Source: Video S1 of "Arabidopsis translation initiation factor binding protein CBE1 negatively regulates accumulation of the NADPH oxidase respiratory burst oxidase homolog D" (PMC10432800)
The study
The authors ask whether CBE1, a plant-specific protein known to interact with the translation initiation factor eIF4E1, has a role in plant immune signalling, and where it is located in the cell.

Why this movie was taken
It is the mock control (water) for a matching movie with 1 µM flg22, a bacterial flagellin peptide that triggers immune responses. Leaf discs of Nicotiana benthamiana transiently expressing eGFP-CBE1 from the strong 35S promoter were kept overnight in water, then imaged live by confocal microscopy. Single panel; the only signal shown is eGFP-CBE1, with colours reversed, so darker means more signal on a pale background. Confocal z-stack images were taken every 2 min over 32 min; the printed clock runs from 0 to 32 min. Scale bar 50 µm.

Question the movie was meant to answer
Where is eGFP-CBE1 in the leaf cells, and does its distribution change over about half an hour without elicitor?

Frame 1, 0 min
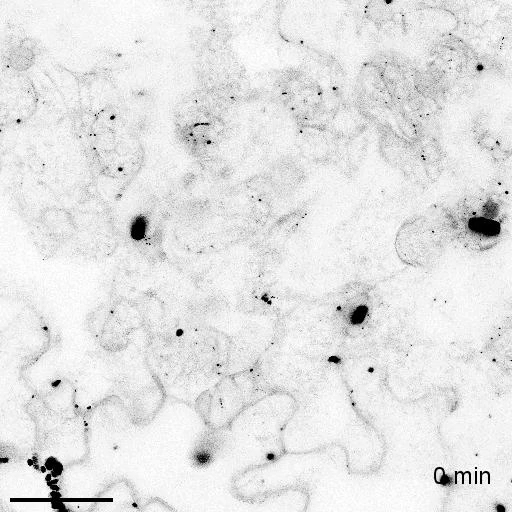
These are leaf epidermal pavement cells of *Nicotiana benthamiana*, interlocking like jigsaw pieces. A large vacuole usually presses each cell's cytoplasm into a thin layer, where actin and myosin drive streaming. The cells make eGFP-CBE1 from a strong promoter, so they probably contain more CBE1 than a plant normally would. CBE1 interacts with eIF4E1, which recognises the mRNA cap, so it could act where mRNAs are translated, stored or decayed. This water control shows how CBE1 behaves without flagellin, the baseline for judging an flg22 response.

At the start, CBE1 is already split between a dilute cytoplasmic pool and concentrated bodies. The dilute pool faintly traces the lobed cell margins and a mottled cortical layer, while the pale interiors fit vacuoles. Many foci, from about a micrometre to a few micrometres wide, lie within this cytoplasm or along its edges, some in short rows. They could be ribonucleoprotein condensates such as P-bodies, but no marker confirms this. A few saturated bodies about 8–15 µm long could be nuclei or overexpression aggregates; the clustered chain by one cell border also looks aggregate-like. CBE1 foci therefore do not require added flg22, although overexpression, disc cutting or *Agrobacterium*, if used for delivery, may contribute.

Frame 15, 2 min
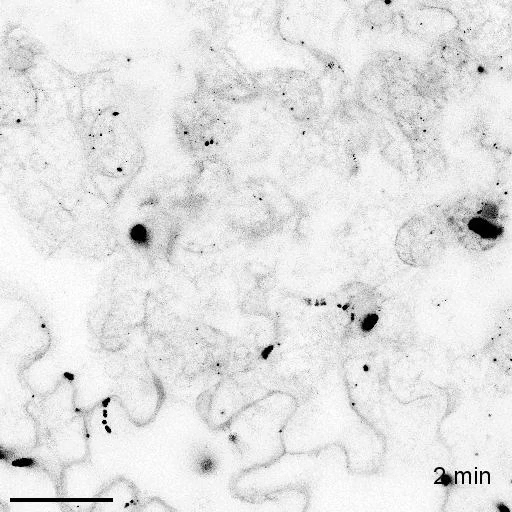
The cytoplasm is carrying CBE1 bodies around the cell, while the walls stay fixed. Between stacks, the chain by the cell border disappears, a row of bodies shows up along a neighbouring lobe, and another lines up near the large central body. Actin-myosin streaming probably drives this, since diffusion would hardly move micrometre-sized bodies so far. With two minutes between stacks, individual movers cannot be matched, so disappearance here does not mean dissolution.

Not all bodies travel: several small foci along cell margins and in the cortex hold their places, perhaps tethered or in slow cytoplasm. The large central body shifts about 6 µm but persists, which fits either a nucleus or an aggregate.

I earlier called the clustered chain aggregate-like; its loss argues against a fixed aggregate, and because slices are taken in sequence, such rows may be one moving body caught repeatedly. CBE1 remains split between diffuse and condensed pools, so foci counts must allow for this traffic.

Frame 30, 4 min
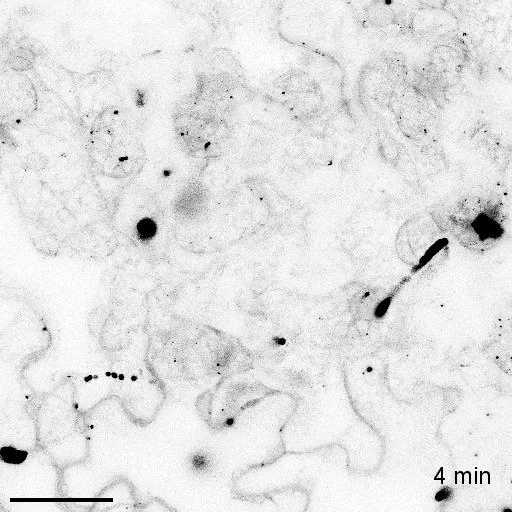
Streaming is now carrying concentrated CBE1 along what is probably a transvacuolar strand, a thread of cytoplasm crossing the vacuole on actin bundles. A dense streak about 20 µm long lies on a faint strand running from the central body toward the large body in the next cluster. Its scalloped outline fits one body caught repeatedly as it moved through the stack, though a stretched or genuinely long assembly is possible.

The central body has shifted about 9 µm and become teardrop-shaped, tapering into the strand. A nucleus held in a cytoplasmic pocket could do this, but so could a deformable aggregate or motion during the scan.

In the lower lobed cells, the earlier row has gone and a differently oriented one spans about 25 µm, which again suggests passing bodies. Some foci stay put, and the dilute pool looks much the same, so CBE1 is being moved around, with no clear shift between pools.

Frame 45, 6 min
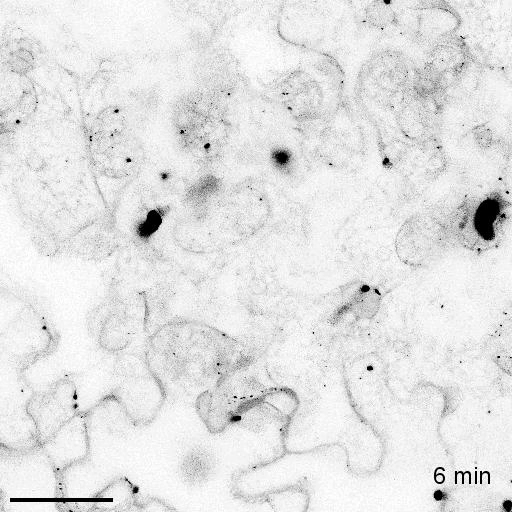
Streaming has cleared the dense CBE1 from the transvacuolar strand, while the strand itself survives as a faint thread. The teardrop-shaped central body has also gone from its pocket. Fully exposed now is a paler, rounded structure about 13 µm across, with two small foci at its edge and a hazy CBE1 trail beside it. Its faint disc already lay against the dense body at 2 and 4 min, so the two are separate. The disc could be the nucleus or a cytoplasmic pocket, and my earlier idea that the dense body was a nucleus weakens; a mobile CBE1 assembly now fits better.

The large body at the strand's far end has changed from angular to kidney-shaped, about 22 µm long. It may have taken in arriving material, but rotation or motion during the scan would look similar. Elsewhere, another large body and the row in the lower lobed cells have gone, while bodies have appeared in new places, so cargo is probably relocating.

Several small foci still hold their positions, and the dilute pool is much the same. Without flg22, CBE1 bodies therefore move extensively with no clear net assembly or dissolution.

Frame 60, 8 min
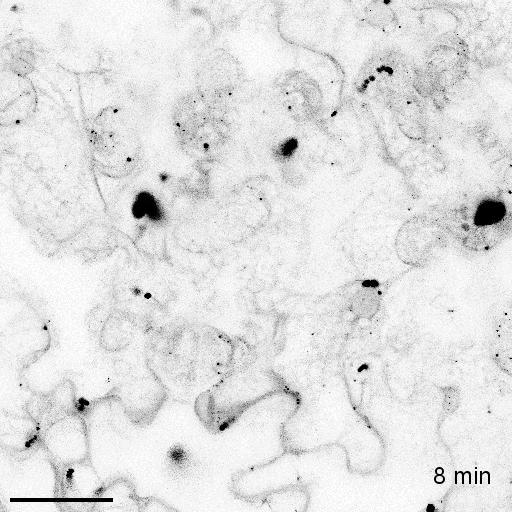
Streaming keeps redistributing the CBE1 bodies while the cell outlines stay put, and the largest bodies are changing shape as well as position. The kidney-shaped body is now a compact ovoid about 17 by 12 µm, so its earlier elongation was not lasting; I suggested it might have taken in material, but rotation, reversible deformation or motion during the scan now fits better. A second large body has shifted about 8 µm and become two-lobed, perhaps two bodies touching or one caught twice.

The pale rounded structure that the dense body lay against is still there, with a pair of CBE1 bodies at its rim. It has barely moved while those bodies come and go, which makes a nucleus more likely, with bodies in the cytoplasm around it, though no nuclear marker confirms this.

A beaded arc about 17 µm long has appeared in one upper cell, probably a moving body caught repeatedly. Several cortical foci hold their places and the diffuse pool looks similar, so without flg22 the bodies still show traffic but no clear net assembly.

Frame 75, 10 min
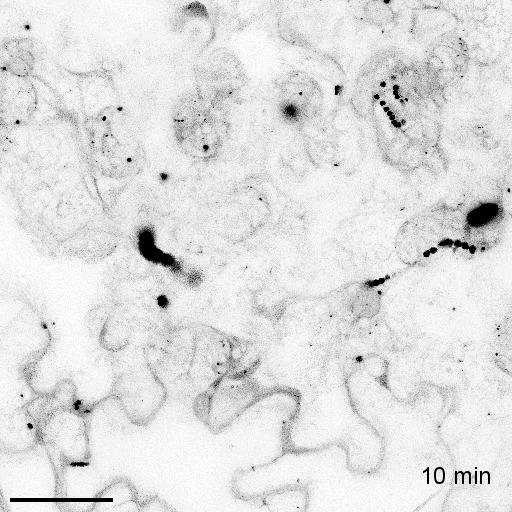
Streaming is again carrying CBE1 along the transvacuolar strand and around the cortex. Beside the large right-hand body, a new chain about 29 µm long follows the curved cytoplasm toward the strand, and the pair at the rim of the probable nucleus has become a short row pointing the same way. In the upper cell, the beaded arc has given way to two rows. In the clearer row the beads are about 2.5–4.5 µm apart, and in the chain mostly about 4 µm. Spacing this regular supports the idea that each row is one body, caught once per slice while moving at a varying speed, so beads should not be counted as separate condensates. Direction cannot be read from this.

The two-lobed body has been replaced, about 20 µm away, by a bent one with a fading tail. This is probably the same cargo drawn out or smeared during the scan, rather than new assembly. Several small foci in other cells have not moved, and the diffuse pool still outlines the same lobes, so transport varies locally while the balance between pools shows no clear change.

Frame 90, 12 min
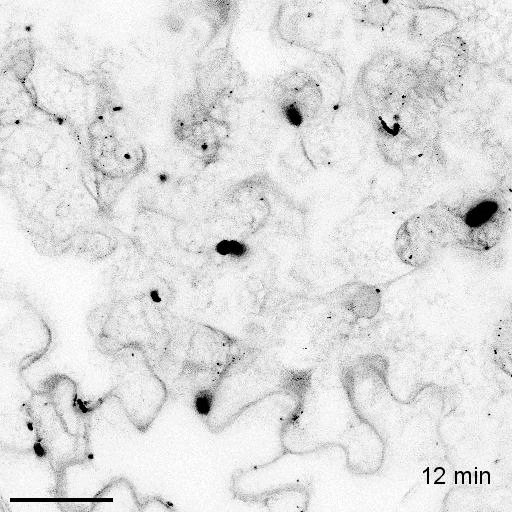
Streaming has moved the large CBE1 bodies again, and most of the long rows have cleared. The bent body with the fading tail is gone, and a compact two-lobed one about 15 µm long lies roughly 38 µm away. If it is the same cargo, the stretched shape was temporary, so smearing during the scan or reversible deformation fits better than growth.

In the lower lobed cells, a dense body about 10 µm long now fills a cytoplasmic pocket that held only dilute CBE1 two minutes ago. Arrival by streaming or from another depth is more likely than assembly, though one interval cannot exclude rapid condensation. The same caution applies to the upper body, which has gone from a blurred spot to a dense oblong.

The right-hand body has barely moved while the chain beside it vanished, and the probable nucleus keeps one focus at its rim. Anchoring therefore differs between bodies. The dilute pool has shifted locally, pooling at some lobe tips, without obvious overall loss.

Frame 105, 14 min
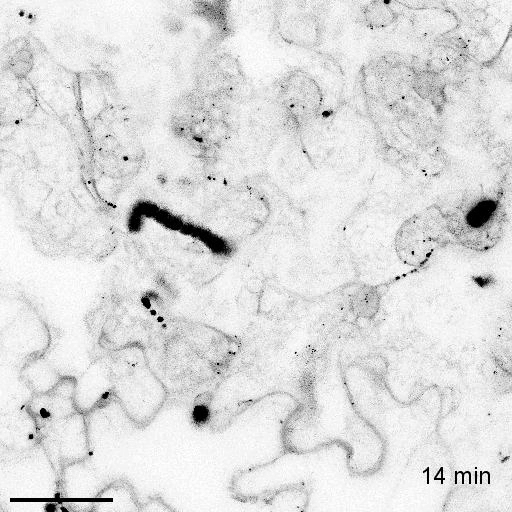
Streaming is now driving one of the largest CBE1 bodies across its cell. A dense, bent streak about 58 µm long, with scalloped edges, has one end close to where the two-lobed body sat two minutes ago. This is most simply that body caught repeatedly as it left along a turning path. If so, it averaged at least about 0.5 µm/s, within the range of actin-myosin streaming and far too fast for diffusion. A fibre assembling this quickly is less likely, but the next stack should tell.

Just below, a smaller body has left a row of four spots about 5 µm apart that shrink toward one end, as expected if it moved while slipping out of the imaged slices. Small beads also line the transvacuolar strand beside the probable nucleus, so that route is in use again.

The dense oblong and hook-shaped bodies in the upper cells have gone, whereas the right-hand body stays and the lower one has moved only about 5 µm, becoming rounder. The diffuse pool still follows the same lobes, so this remains traffic without a clear net change in condensation.

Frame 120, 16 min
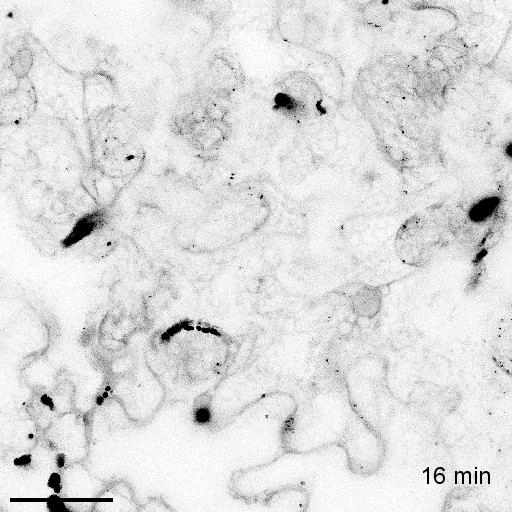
The long streak was cargo in transit rather than a fibre: it has cleared completely, and a single tapered CBE1 body with a fading tail lies about 25 µm beyond the end nearer the left-hand cytoplasmic strands, where those strands converge. This is probably the same body, slowed at a junction, although its path between stacks was not recorded.

Streaming has also replaced the nearby four-spot row with a beaded arc about 32 µm long, hugging the curved edge of a lobe. Its overlapping beads fit one or a few bodies following the cortical cytoplasm. The transvacuolar strand has lost its beads but persists, and the probable nucleus is evenly faint, with no large body at its rim.

More dense bodies have gathered at the lower-left cell junctions and one has appeared in an upper cell, probably delivered from elsewhere or from another depth. The large right-hand body and the round lower one stay put, so anchoring still differs between bodies. The dilute pool remains, with local fading along some margins but no clear conversion into foci.

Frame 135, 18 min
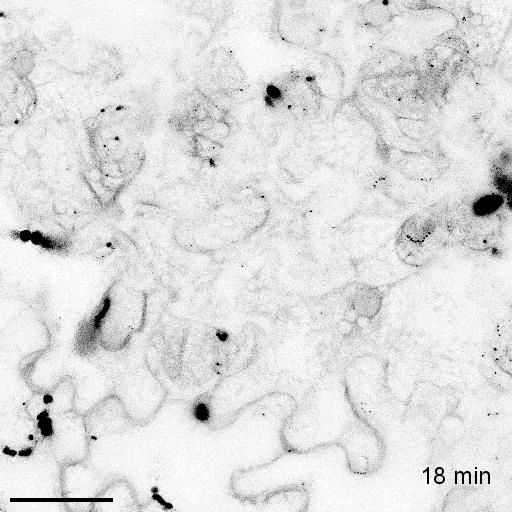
Streaming keeps the large CBE1 bodies moving and is also reshaping the cytoplasm around them. The tapered body I described as slowed at the strand junction has left. A beaded one with a fading tail lies about 20 µm away, so if it is the same cargo, any pause was brief.

The arc along the lobe has collapsed to one compact body near its right-hand end, with two small foci below it unmoved. This supports a single body caught repeatedly, now slowed or held there.

Between these sites, a dense streak about 17 µm long has appeared along a newly distinct loop of cytoplasm, beside a hazy patch of CBE1. Cytoplasm has probably flowed in with its cargo, though the haze could be an out-of-focus body.

A second large CBE1 mass with a hazy tail has come up beside the large right-hand body, at the field edge. It is probably cargo passing or arriving, since nothing lay there two minutes ago except a body farther along the edge. A fine curved row of beads nearby suggests that small bodies travel too. The right-hand body and the round lower one hold their places, and CBE1 remains split between dilute and condensed pools without flg22.

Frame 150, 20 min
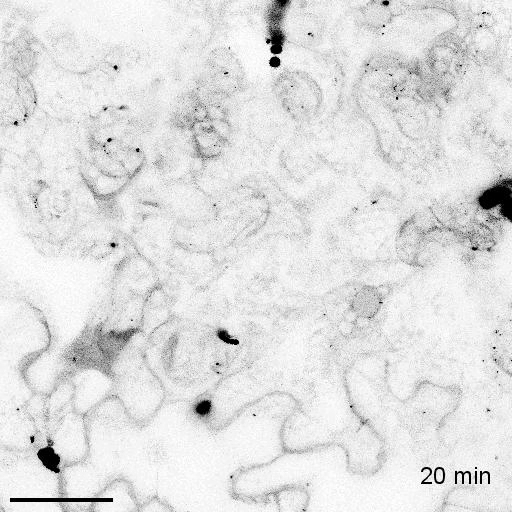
Cytoplasm is pooling between the lower-left lobes as streaming continues. The hazy CBE1 patch has spread into a sheet about 38 µm across, with margins that curve around the neighbouring lobes, while the dense streak beside it has gone. This shape favours a pool of cytoplasm over the out-of-focus body I considered. The streak probably left with the flow, but its dissolution into the dilute pool cannot be excluded; a slight change in tissue depth could also expose more cytoplasm.

The second large mass now touches the right-hand body, and the two form one bent outline cut off by the field edge. Contact, overlap in depth or fusion would look alike here.

At the lower-left junctions, the scattered bodies have been replaced by one dense body about 15 µm long. Fusion is possible, but my earlier "gathering" may have been one or a few bodies caught repeatedly.

In the upper cell, the large body has moved, leaving spots and a fading trail. The round lower body, the probable nucleus and the paired small foci stay put, so condensed CBE1 persists without flg22, with redistribution clearer than net loss.

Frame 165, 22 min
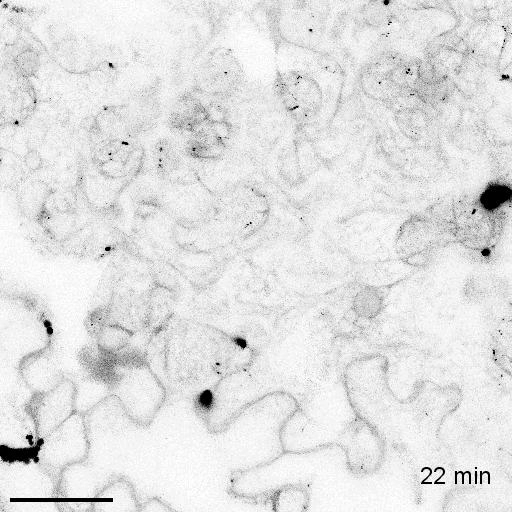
Streaming is reshaping the pooled cytoplasm between the lower-left lobes rather than dispersing it. The CBE1 sheet persists but now lies mostly lower, about 33 µm across, beneath a pale rounded compartment edged by a thin, CBE1-rich strand. A vacuolar lobe or bulge may have displaced the cytoplasm. The sheet's blurred margins and the more complete outlines of nearby lobes also allow for a small change in depth.

At the lower-left junction, the compact body has been replaced by a scalloped streak about 22 µm long, cut off by the field edge. Repeated capture of moving cargo explains this better than growth. A two-beaded body has also appeared along a neighbouring lobe margin, and the upper cell's large body and its trail have gone.

Most of the mass that touched the right-hand body has moved on, leaving one outline that still reaches the field edge. Its area has fallen by about a quarter, so the contact did not simply add to the body, although some merging cannot be excluded. The lower body has moved only about 5 µm. The paired foci and probable nucleus hold their places. Small foci rise slightly across the upper cells but not over the field as a whole, so net condensation is not established.

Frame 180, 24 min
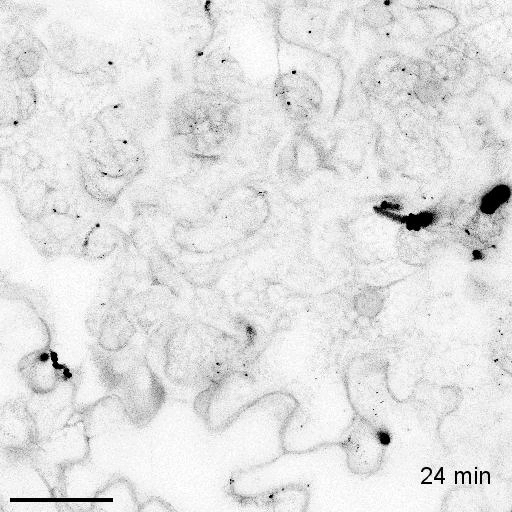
Holding of the CBE1 bodies now looks reversible. The round lower body, nearly stationary since about 12 min, has left its lobe, and only dilute CBE1 remains there. A similar body now sits about 90 µm away at another lobe margin. Streaming could cover that in two minutes, but neither its identity nor a continuous route within one cell is established. I called the lower body anchored; paused is the better word.

Cytoplasm from the pooled sheet has probably drained into the adjacent lobe, where CBE1 now fills the tip and is densest along one side, although a change in depth could contribute. The lower-left streak has cleared, while a beaded zigzag has appeared at a junction farther up.

Near the right-hand body, a forked, scalloped streak about 29 µm long fits passing cargo; that body itself stays. The paired foci and probable nucleus also persist, so without flg22 this remains redistribution rather than clear dissolution.

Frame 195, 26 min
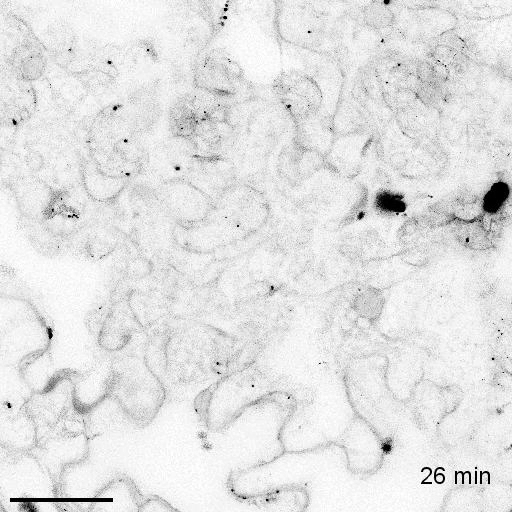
The cargo that made the forked streak has probably slowed rather than streamed away, as I implied with "passing". A compact CBE1 body about 14 µm long now sits near the fork's far end, roughly 15 µm from its former dense end. Its ragged edge suggests small movements during the scan. The right-hand body stays, but the CBE1-rich cytoplasm beside it has been reshaped into a curved strand, while a smaller body below has gone.

The body that appeared at the lower lobe margin has moved only about 5 µm and looks smaller with a hazier rim. Pausing at a new site fits, and a change in depth could explain the apparent shrinkage.

At the lower left, the zigzag has cleared. The filled lobe tip has paled while bands of dilute CBE1 thicken along neighbouring margins, so cytoplasm is probably still flowing between them. The paired foci and probable nucleus persist, again without clear net assembly or loss.

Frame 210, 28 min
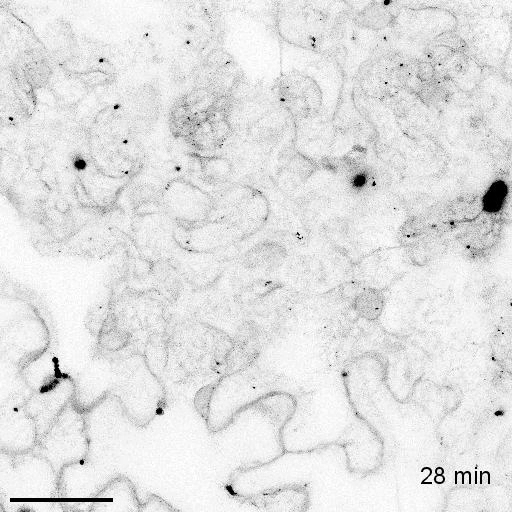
Both recent stopping places of the CBE1 bodies proved temporary. The ragged body near the former fork has left; a rounder one, about 7 µm across with a soft halo, lies roughly 18 µm away. It may be the same cargo seen at another depth, so its smaller size does not establish dissolution. The body paused at the lower lobe margin has also gone, leaving only dilute CBE1, while dense bodies have appeared at other lobe edges.

At the lower-left junction, a branched chain about 17 µm long now lies just below where a smaller body sat. One body turning as it was caught repeatedly could make this, as could two converging cargoes.

The right-hand body still holds its place, and small foci now dot the strand leading from it, probably travelling along it. Dilute CBE1 has thinned in the lower-left bands and filled a central lobe tip, fitting continued cytoplasmic flow or a depth change. The probable nucleus persists, so without flg22 CBE1 keeps moving without clear net assembly or loss.

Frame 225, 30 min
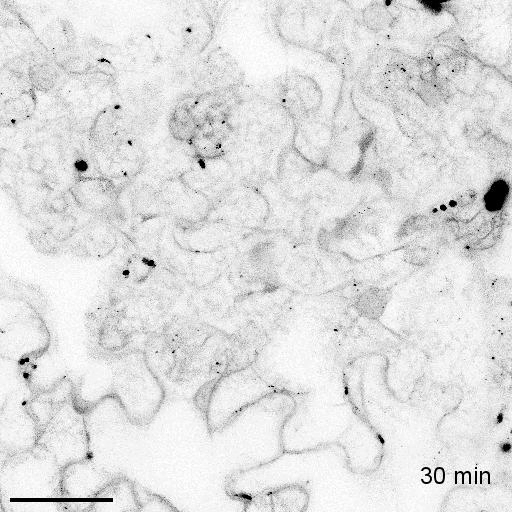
Streaming continues to reroute CBE1 through a cytoplasm that is itself changing shape. The lower-left branched chain has gone, and four separate spots lie about 15 µm away at the base of the adjoining lobe. One body caught repeatedly, or several converging cargoes, remains possible; breakup cannot be excluded.

The right-hand body still holds its place. Three beads, evenly spaced about 4–5 µm apart and larger toward that body, now form a line in the cytoplasm beside it. They lie roughly 8 µm from the strand whose foci I described, so this is probably a separate path. One cargo moving steadily through the focal range fits. Nearby, the CBE1-lined strand and fine threads have reorganised, so cytoplasm is flowing around a body that stays put.

The rounder body near the former fork is gone; a dilute band about 20 µm long now lies near its site. Cytoplasmic inflow or depth explains this more simply than dissolution. The probable nucleus has become angular, perhaps pulled by strands.

More bright foci show in the upper central patch, but no more than in the first stack. Dense bodies, paired foci and dilute CBE1 all persist, so net assembly remains unproven.

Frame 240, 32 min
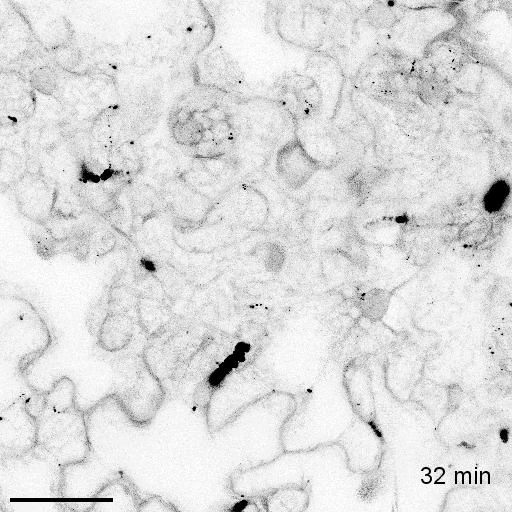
Streaming is still moving CBE1 cargo at the end of the control. A scalloped streak about 27 µm long now crosses cytoplasm above a central lobe that held only small foci two minutes ago. One large body caught repeatedly explains this better than sudden assembly, though its source is unseen. In the upper-left cell, the round body has become a bent chain about 18 µm long, probably starting to move. The three beads beside the right-hand strand have gone, and a compact body with a beaded tail lies about 20 µm away, perhaps the same cargo, while the large right-hand body stays.

Most of the brightest foci I noted in the upper central patch have gone, although faint ones are now more numerous there, so no lasting assembly of large foci is seen. The probable nucleus keeps its faint signal, with foci at its rim and strands attached.

Over 32 minutes without flg22, CBE1 stays divided between dilute cytoplasm and mobile bodies. The dilute signal ends roughly 45% above its start, mostly in the upper and middle cells, and the count of small foci has doubled since 24 min. A change in depth could produce both, so neither shows net synthesis or assembly. An elicitor effect would need to exceed this drift as well as the traffic.

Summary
Pavement cells hold eGFP-CBE1 in two forms: a dilute pool in the thin cytoplasm around the vacuole, and bodies ranging from small foci to masses nearly 20 µm long. Both are present at 0 and 32 min. Streaming, probably driven by actin and myosin, moves bodies through the cortex and along transvacuolar strands. Beaded rows and scalloped streaks at 4, 8, 14 and 16 min are best read as moving bodies caught repeatedly during a stack. The 58 µm streak at 14 min was gone by 16 min, which argues against a stable fibre.

Bodies also pause. One stayed in a lower lobe from about 12 to 22 min and was gone by 24 min. The large right-hand body remained throughout, shifting about 14 µm by 22 min and then staying still; a second mass came up to it at 18–20 min and had mostly moved on by 22 min. Cytoplasm pooled between lower-left lobes at 18–22 min, then probably drained into a neighbouring lobe by 24 min. Local changes were large, but neither condensation nor dissolution clearly prevailed.

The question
Partly answered. The cell outlines and foci show that CBE1 is cytoplasmic, both dilute and in bodies, from 0 min onward. Signal also fills a probable nucleus, a disc about 13 µm across seen in every stack from 6 min, and similar discs persist in two other cells. Nuclear CBE1 is possible, but cytoplasm above or below the disc could contribute. Distribution changes constantly, yet both pools persist. Counts are not flat: small foci went from 114 at the start to 74 at 24 min and 152 at 32 min, while the brighter ones ended near where they began. Dilute signal rose by roughly 45%, unevenly across the field. The probable nucleus also dimmed and recovered between 14 and 32 min, so depth is a likely cause, and no net shift is established. In the flg22 companion, foci rise by about half over the last 8 min, but here they double without flg22, so that rise alone cannot be credited to the elicitor. Without markers, the movie cannot identify the bodies as P-bodies.

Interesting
1. The right-hand body stays while neighbouring cargo moves. It could be caged by cytoskeleton, too large to transport, or an overexpression aggregate. Its persistence is clear; the cause is not. Imaging actin and a nuclear marker, applying latrunculin B, bleaching part of the body and using the native promoter would help separate these.

2. Bodies alternate between pausing and fast travel, at roughly 0.5 µm/s or more around 14 min if the streak was one body. Organelles and a cytosolic tracer in *N. benthamiana* epidermis average 0.6–1.5 µm/s (PMC4591342). Pausing might bring CBE1 near particular mRNAs or organelles, or simply reflect local flow. I am fairly confident of the switching, less of the speed. Single-plane imaging every second, with ER and actin markers, would test this.

3. Small foci and large bodies may differ in kind: between stacks, 14–40% of small foci held their places, far more than chance, and one stayed from 0 to 30 min, while most large bodies moved on. The small foci could be ribonucleoprotein condensates and the large ones aggregates; this is a guess. Movement cannot decide it, because inclusion bodies of a viral protein also stream at organelle speeds in this tissue (PMC4591342). DCP1 co-imaging, mRNA labelling, cycloheximide and expression titration could distinguish them.

